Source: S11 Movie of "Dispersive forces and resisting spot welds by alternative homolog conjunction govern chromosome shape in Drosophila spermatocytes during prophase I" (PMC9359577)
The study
The authors use Drosophila males with rearranged or cut chromosomes to ask how chromosomes are arranged, linked and oriented in spermatocytes before and during the first meiotic division (M I).

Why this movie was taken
It follows one quadrivalent, a mass of four associated chromosomes with four centromeres, during M I in a spermatocyte heterozygous for the reciprocal translocation T(2;3)ftzRpl between chromosomes 2 and 3. Cenp-A/Cid-EGFP (green) marks centromeres; His2Av-mRFP (grey) marks chromatin. Spheres mark the quadrivalent's centromeres: yellow for chromosome 2, blue for chromosome 3; orange and pale blue are probably shades of these. The purple outline is presumably a computed surface around the chromatin. Green spots without spheres are not identified. Live spinning disc confocal z stacks, single 3D view. The movie covers five consecutive time points; its 20 frames may repeat time points with changed display or viewing angle. Printed clock 17:04 to 18:44 (min:sec), probably relative to onset of nuclear envelope breakdown. Scale bar 0.7 µm.

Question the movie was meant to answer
What happens to the quadrivalent's shape and the positions of its four centromeres over these time points?

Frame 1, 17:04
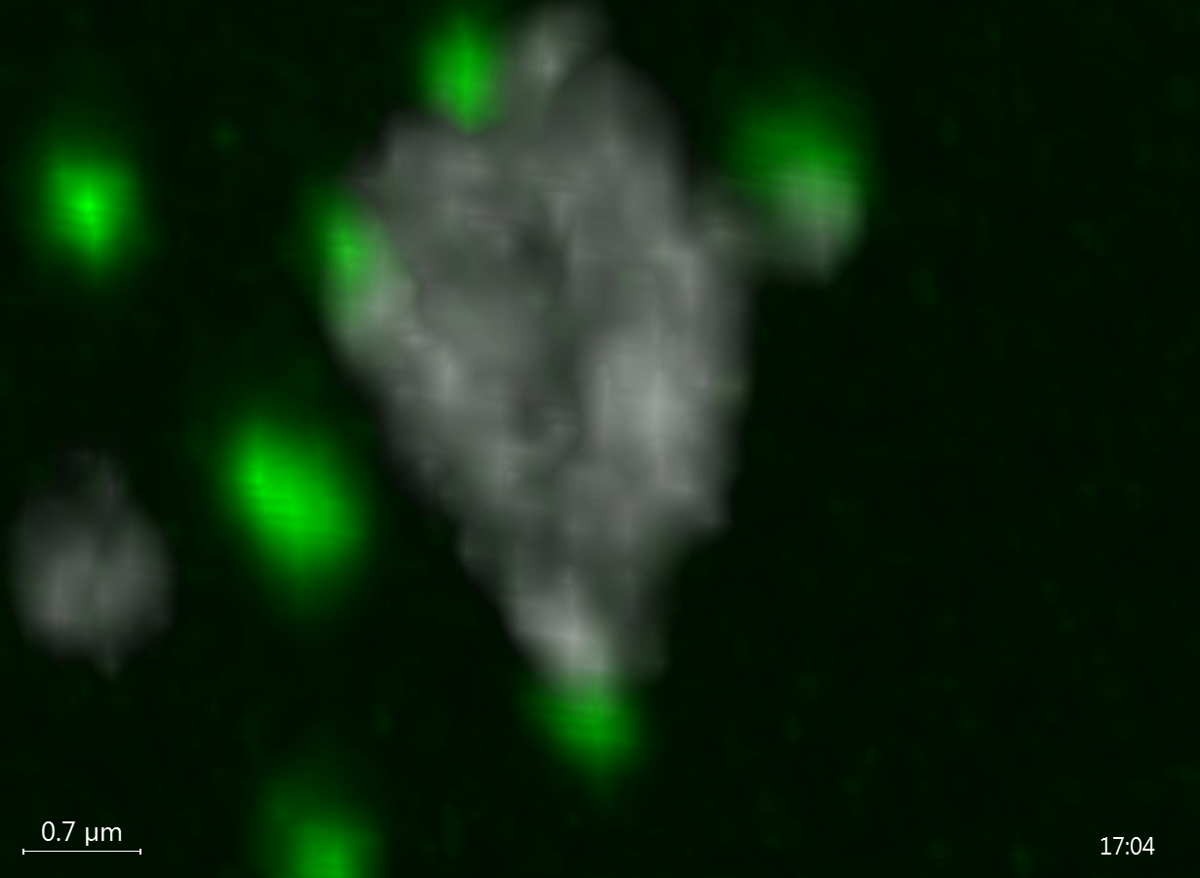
This Drosophila spermatocyte is in meiosis I, about 17 minutes into the printed clock. If the clock starts at nuclear envelope breakdown, it is probably in prometaphase or metaphase I. Drosophila males pair homologs without crossovers, and other work shows that conjunction proteins such as SNM, MNM and UNO hold them together until anaphase I. Sister kinetochores normally act as one unit, so a bivalent becomes stable when its two centromeres are pulled toward opposite poles. In the translocation heterozygote, normal and exchanged chromosomes 2 and 3 pair along their matching segments, linking four centromeres in one body. The experiment asks how that body orients when four centromeres can be pulled.

The quadrivalent is a single compact His2Av-labelled mass about 4 µm long, with a fainter seam between two lobes, so its chromosomes remain associated. Cid caps its narrow tip, where the chromatin tapers as if pulled by kinetochore microtubules, although the spindle is unlabelled. Three more Cid signals lie around the broader end, one on a side protrusion. These are probably its four centromeres, but without spheres their identities are unconfirmed. Other Cid spots, and the small separate chromatin body, probably belong to other chromosomes.

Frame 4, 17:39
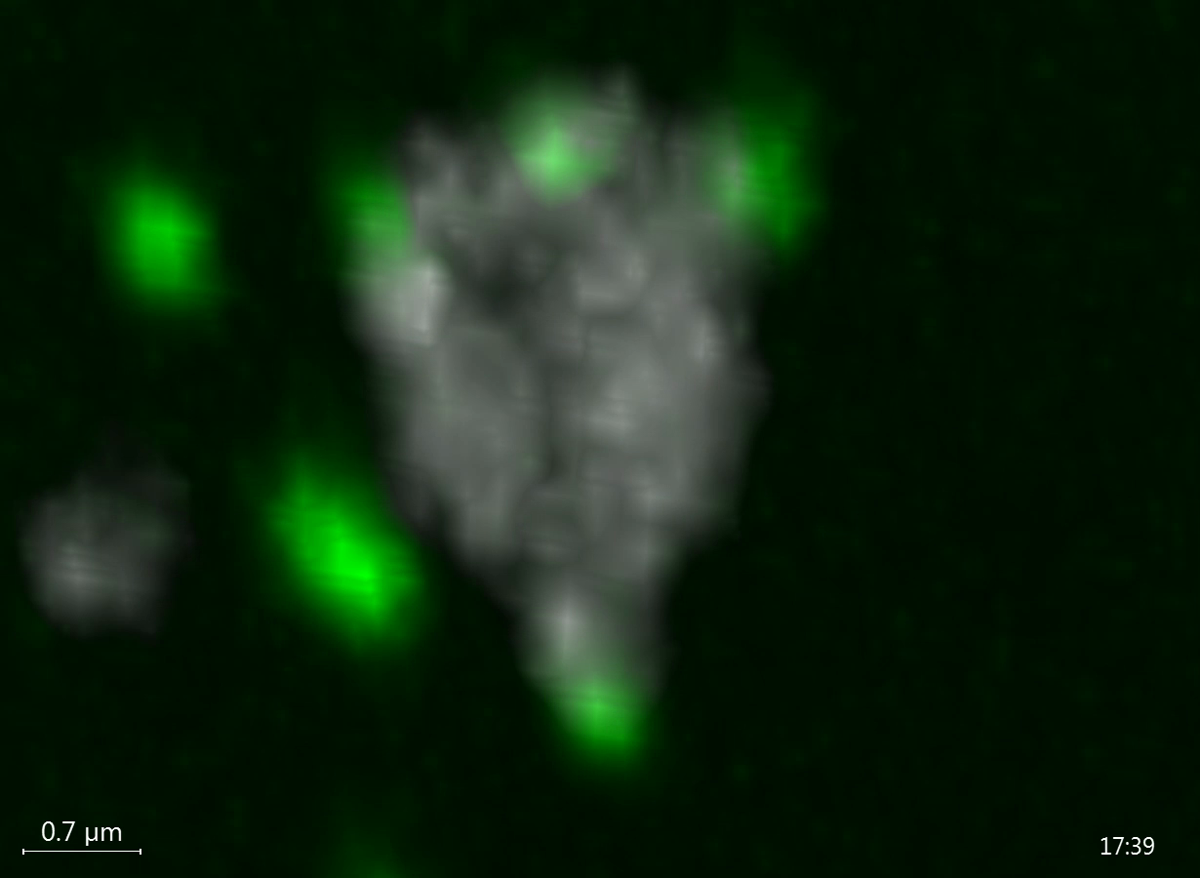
The quadrivalent stays linked through these 35 seconds while two of its centromeres shift, so their attachments are probably still exchanging or pulling unequally. One Cid signal stays at the tapered tip and the lower outer one moves little. The centromere on the side protrusion draws inward while the upper one moves toward it, so their gap narrows from about 2.1 to 0.8 µm by 17:27, then reopens to about 1.2 µm by 17:39, as the protrusion merges with the main body. The three at the broad end finish roughly side by side, each about 3.3–3.4 µm from the tip centromere, whereas at 17:04 these distances ran from about 3.2 to 3.9 µm.

This suggests a three-to-one arrangement, with one kinetochore possibly pulled opposite the other three. Without a labelled spindle that remains a guess, and rotation in depth could account for part of the shift.

The elongated Cid signal beside the quadrivalent resolves into two spots at 17:27, then appears merged again. It is probably two nearby centromeres whose spacing or angle changes, not a lasting separation.

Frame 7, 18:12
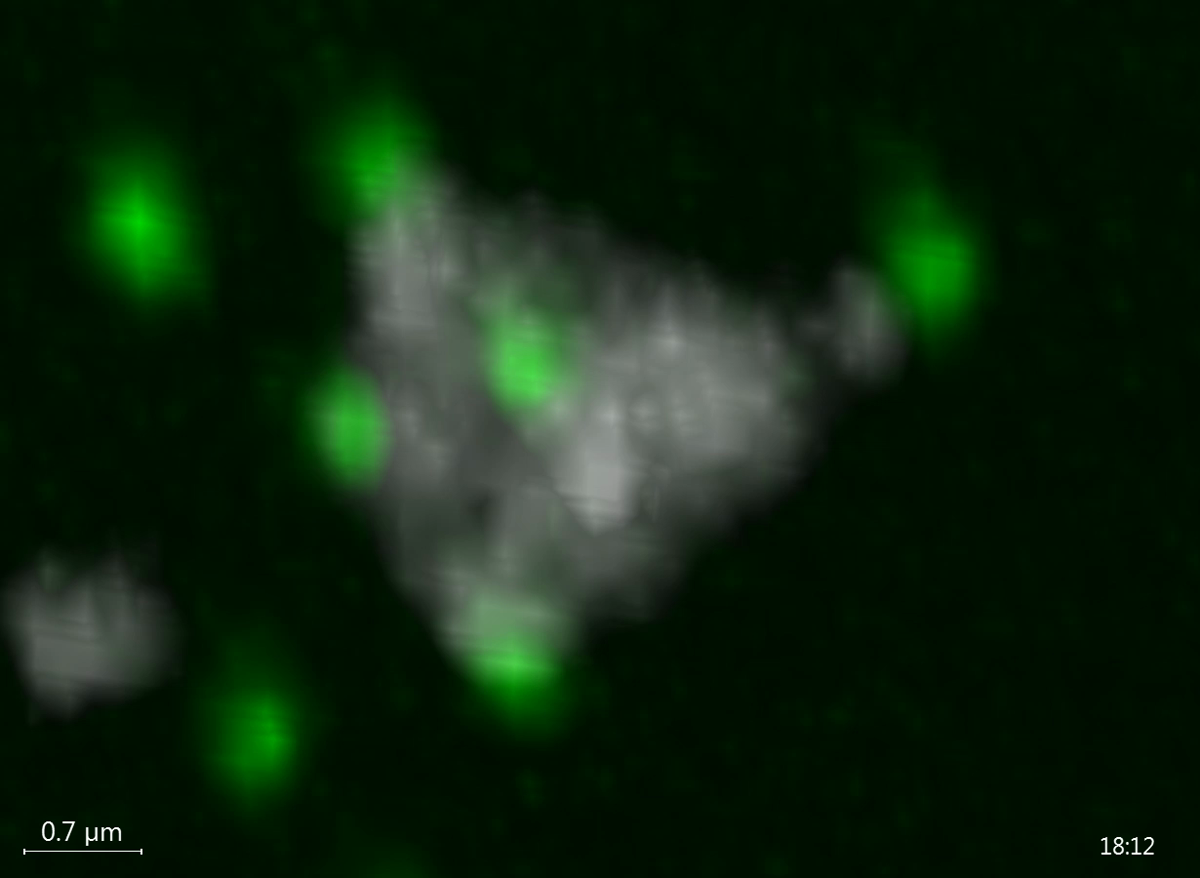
The quadrivalent is being pulled into a new orientation, so its attachments are still unstable. Between 17:50 and 18:12, the centromere that had drawn in at the broad end swings out about 1.7 µm, dragging a small chromatin knob that stays joined by only a thin neck. At roughly 4–5 µm/min, this is probably a kinetochore captured by microtubules and hauled toward a spindle pole. The chromatin bends from a wedge into a triangle, pulled at three corners: the original tip, this knob and a second outer Cid signal. The linkage holds, even as the body deforms.

The three-to-one arrangement I suggested is breaking up. The most abrupt change comes after 18:01: no Cid signal is left at the place between the two outer ones, and one now lies over the middle of the body. This is probably the same centromere, moved about 1.5 µm toward the tip in 11 seconds, which halves its distance from the tip centromere to about 1.8 µm.

The neighbouring Cid pair also rearranges: one signal lies against the quadrivalent's flank and another about 1.9 µm away, if these are the same two. The flank signal makes a fifth on or beside the body and probably belongs to another chromosome.

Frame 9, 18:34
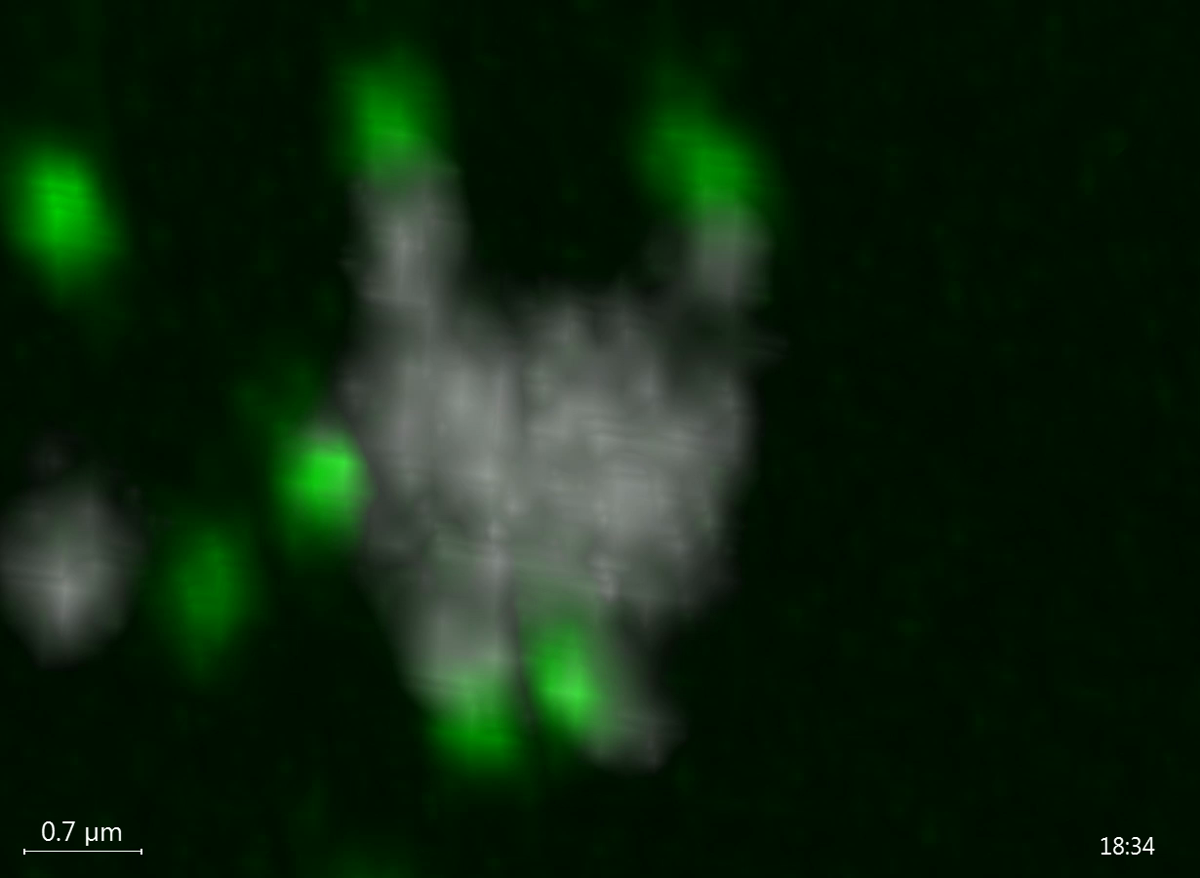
The quadrivalent swings into a two-to-two arrangement, consistent with two kinetochores being pulled toward each spindle pole. The Cid signal over its middle travels about 1.9 µm in 22 seconds to lie 0.6 µm from the original tip centromere. Its movement is fairly steady, at about 5 µm/min, which fits microtubule-driven transport. The centromere on the chromatin knob barely moves until 18:23, then swings about 1.2 µm toward the other outer centromere, leaving a gap of about 1.9 µm, down from 3.3 µm at 18:12.

Chromatin now stretches into prongs behind both outer centromeres, about 3–3.6 µm from the opposite pair, so pulling is probably balanced while conjunction holds the mass together. In Drosophila spermatocytes such tension stabilizes attachments (PMC5957430); whether this arrangement lasts is not yet shown.

The flank Cid signal has only a small, shallow chromatin corner beneath it and no prong, so it is probably the extra signal from another chromosome, though contact cannot be excluded. Without spheres, which chromosome 2 and 3 centromeres share a side remains unknown.

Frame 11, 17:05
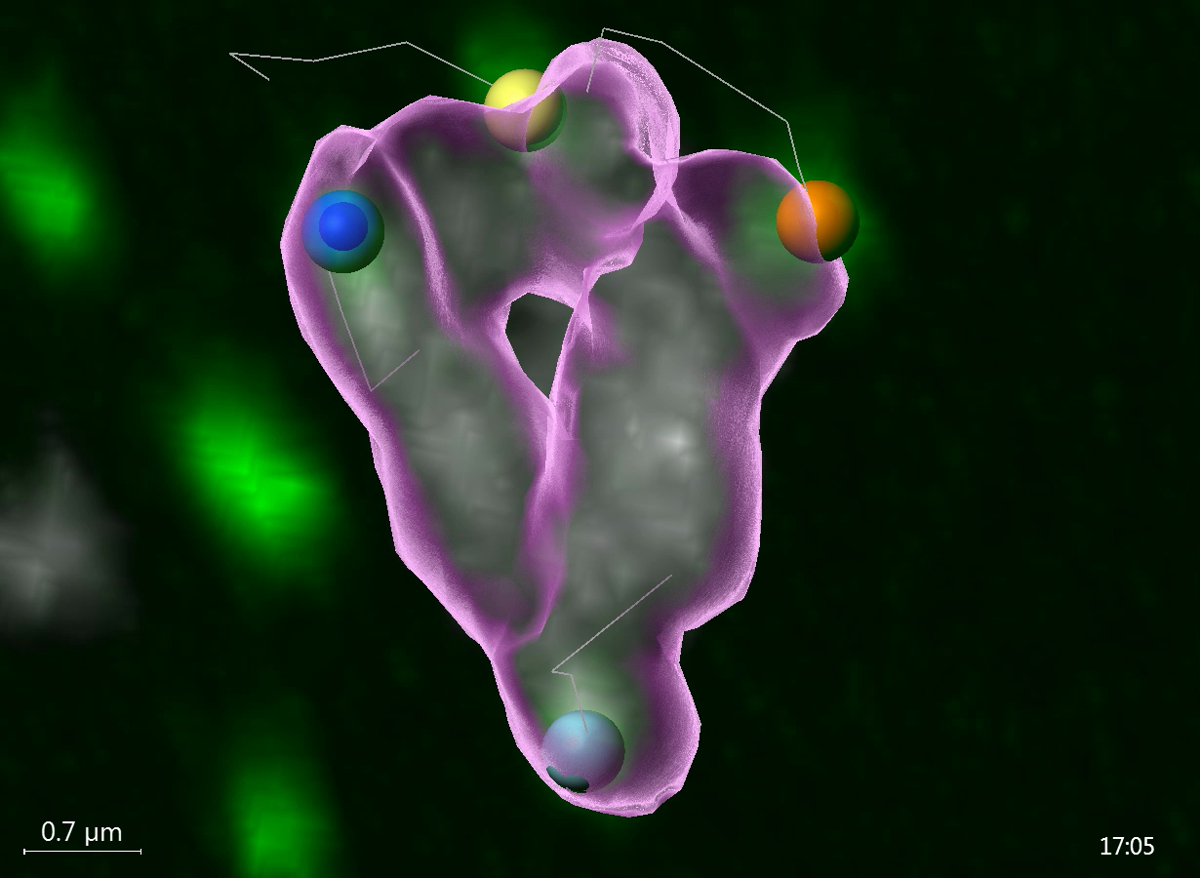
The quadrivalent settles further into its two-to-two arrangement by 18:44, as the last centromere to arrive draws its own chromatin into a prong beside the original tip centromere. The opposed centromeres now lie about 3.4–3.6 µm apart on both sides, compared with about 3.6 and 3.2 µm at 18:34, which suggests that pulling has evened out while conjunction holds. The unmarked flank Cid signal slides about 1 µm along the body without drawing chromatin out, further evidence that it belongs to another chromosome.

The replay from 17:05 confirms the four centromeres and identifies them: both chromosome 2 centromeres and one chromosome 3 centromere lie opposite the other chromosome 3 centromere at the tip. The lines behind them record where they came from, so they were already moving before 17:05. Followed through the first pass, the centromere that crossed to the tip is probably the middle one of the three, a chromosome 2 centromere. Each homologous pair would then be split between the two sides by 18:44, which is not the adjacent-2 arrangement in which homologs share a pole.

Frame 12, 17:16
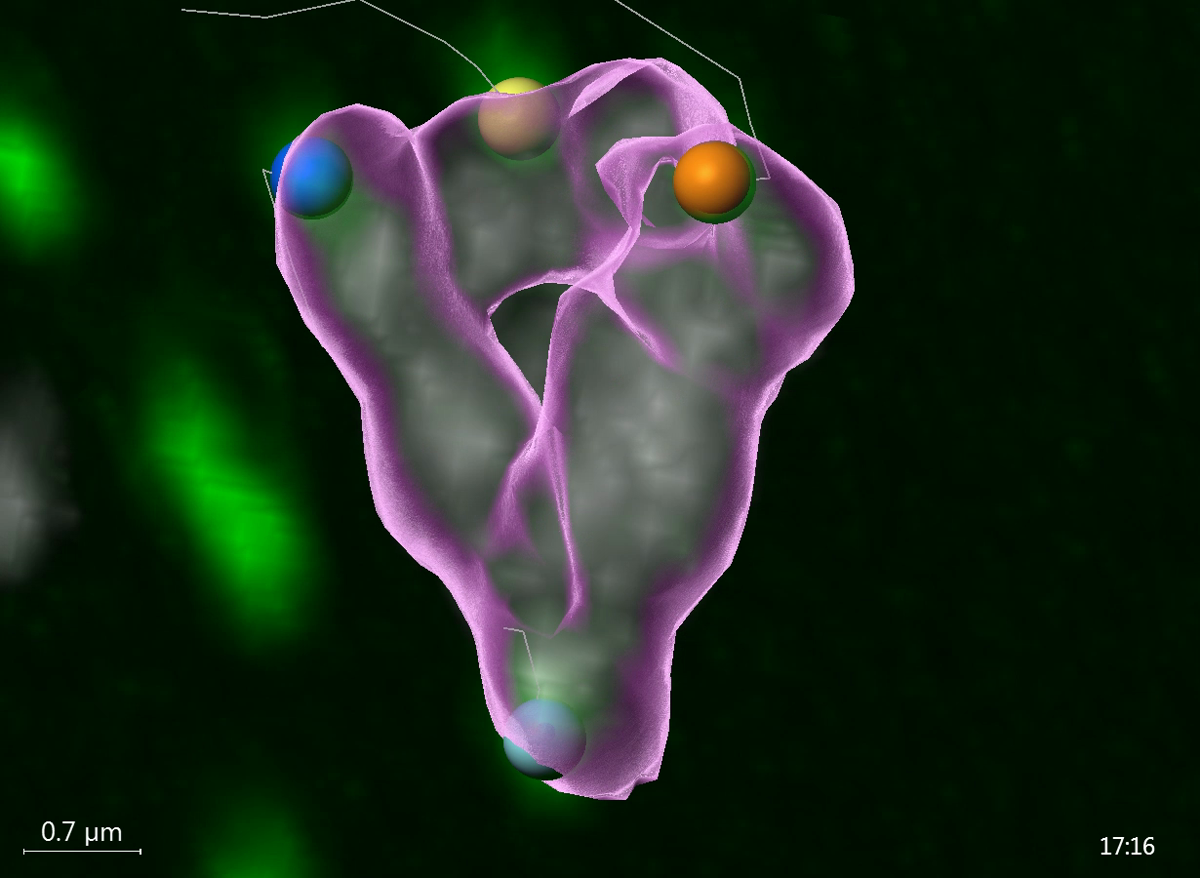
The quadrivalent holds its three-to-one arrangement while one of the three grouped kinetochores shifts, probably because its microtubule attachment is still changing. The chromosome 2 centromere on the side protrusion moves in toward the other chromosome 2 centromere, narrowing their gap from about 1.8 to 1.2 µm in 11 seconds. Its chromatin lobe stays broad as the neck beside it fills in, so the centromere seems to shift ahead of the bulk chromatin, though movement in depth could contribute.

All three lie about 3.4–3.6 µm from the opposing chromosome 3 centromere at the tip, little changed overall. Conjunction therefore still holds, despite the gap between the lobes.

The lobes form a ring around that gap. Going round it, the outer chromosome 3 centromere is followed by the two chromosome 2 centromeres and then the chromosome 3 centromere at the tip, so homologs are neighbours, as expected if matching segments are paired.

The unmarked Cid signal beside the quadrivalent lengthens, as expected if it is two nearby centromeres.

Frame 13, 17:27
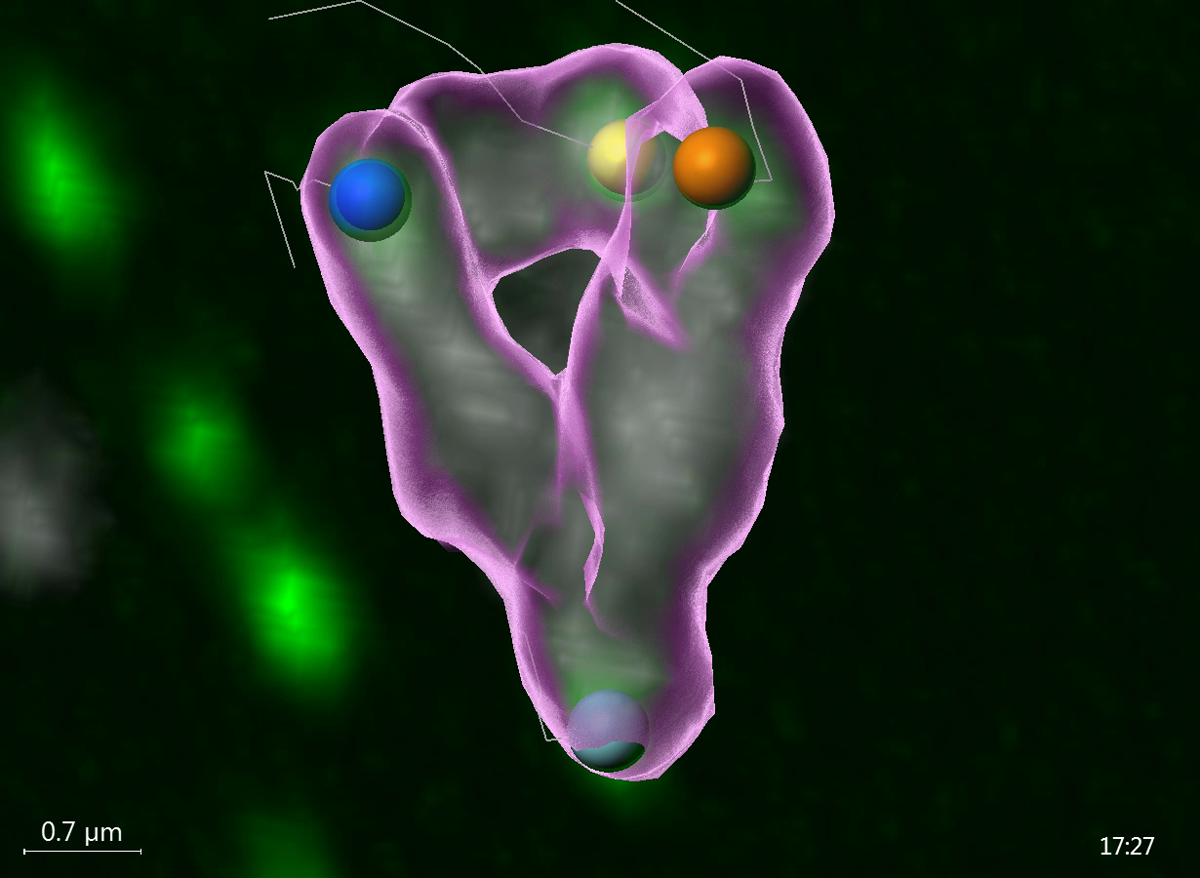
The quadrivalent keeps its three-to-one arrangement while its two chromosome 2 centromeres draw together, narrowing their gap from about 1.2 to 0.5 µm. The middle centromere travels about 0.7 µm in 11 seconds, nearly 4 µm/min. Both chromosome 3 centromeres shift about 0.35 µm the same way, so part of this is probably the whole body moving. Relative to that drift, the two chromosome 2 centromeres converge from both sides. Both kinetochores are probably being drawn toward the same spindle pole, although rotation in depth could exaggerate their closeness.

The chromosome 3 centromeres remain opposed, about 3.5 µm apart, while both chromosome 2 centromeres still face the one at the tip. Chromosome 3 therefore looks bi-oriented and chromosome 2 does not, which could favour further reorientation.

The gap between the chromatin lobes opens slightly, but chromatin still joins them above and below it, so the linkage holds. The neighbouring Cid signal resolves into two spots about 1.1 µm apart.

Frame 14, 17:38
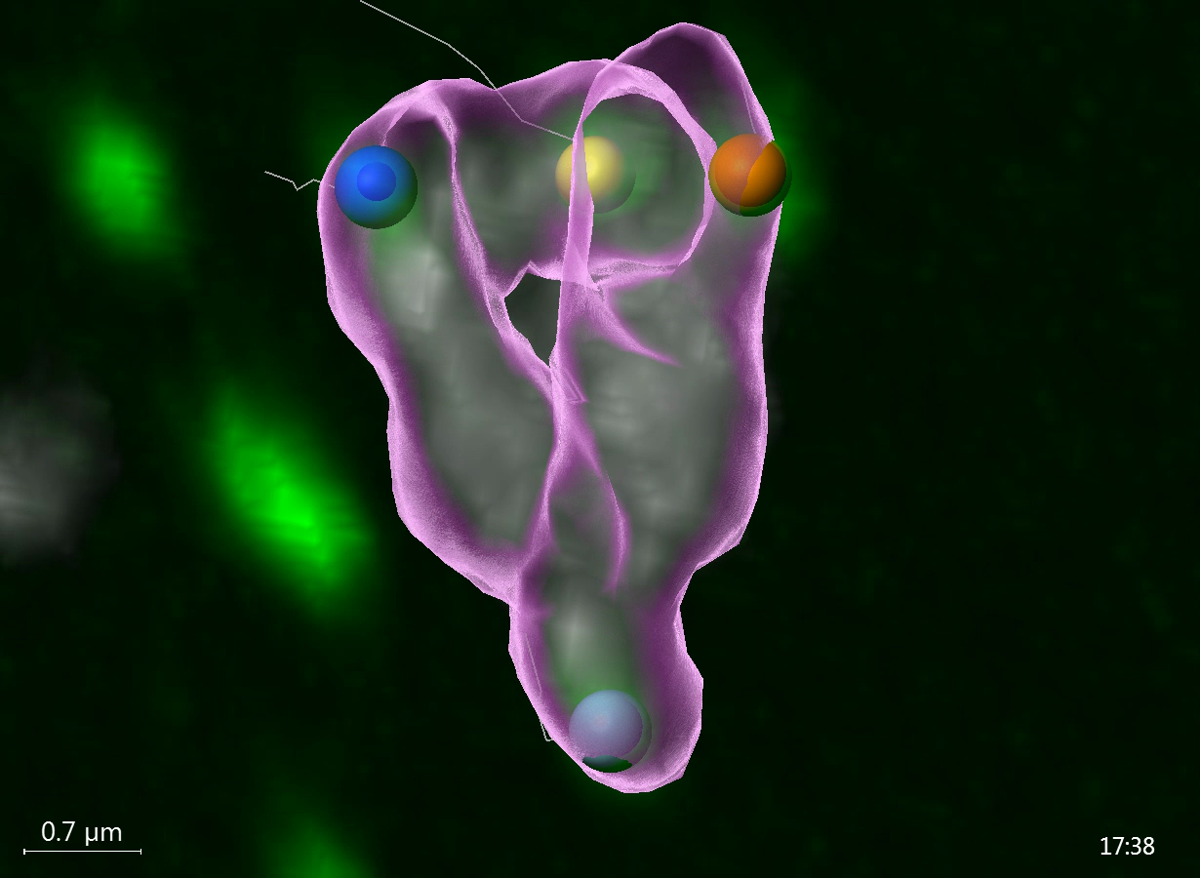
The quadrivalent keeps its three-to-one arrangement, but its chromosome 2 centromeres stop converging and move apart, their gap widening from about 0.5 to 0.9 µm in 11 seconds. Each shifts about 0.2 µm in opposite directions while the chromosome 3 centromere at the tip stays in place, so this is not just drift of the whole body. The convergence I read as both kinetochores being drawn toward one pole was therefore brief. They are more likely being pulled independently on changing attachments, though movement in depth could contribute.

The outer chromosome 2 centromere now sits at the chromatin edge. All three grouped centromeres remain about 3.3–3.5 µm from the tip, where the chromatin narrows into a more distinct stalk, as expected if that kinetochore is under pull. The gap between lobes shrinks and the mass stays linked, so conjunction still holds. The neighbouring Cid spots merge again, supporting a fluctuating pair.

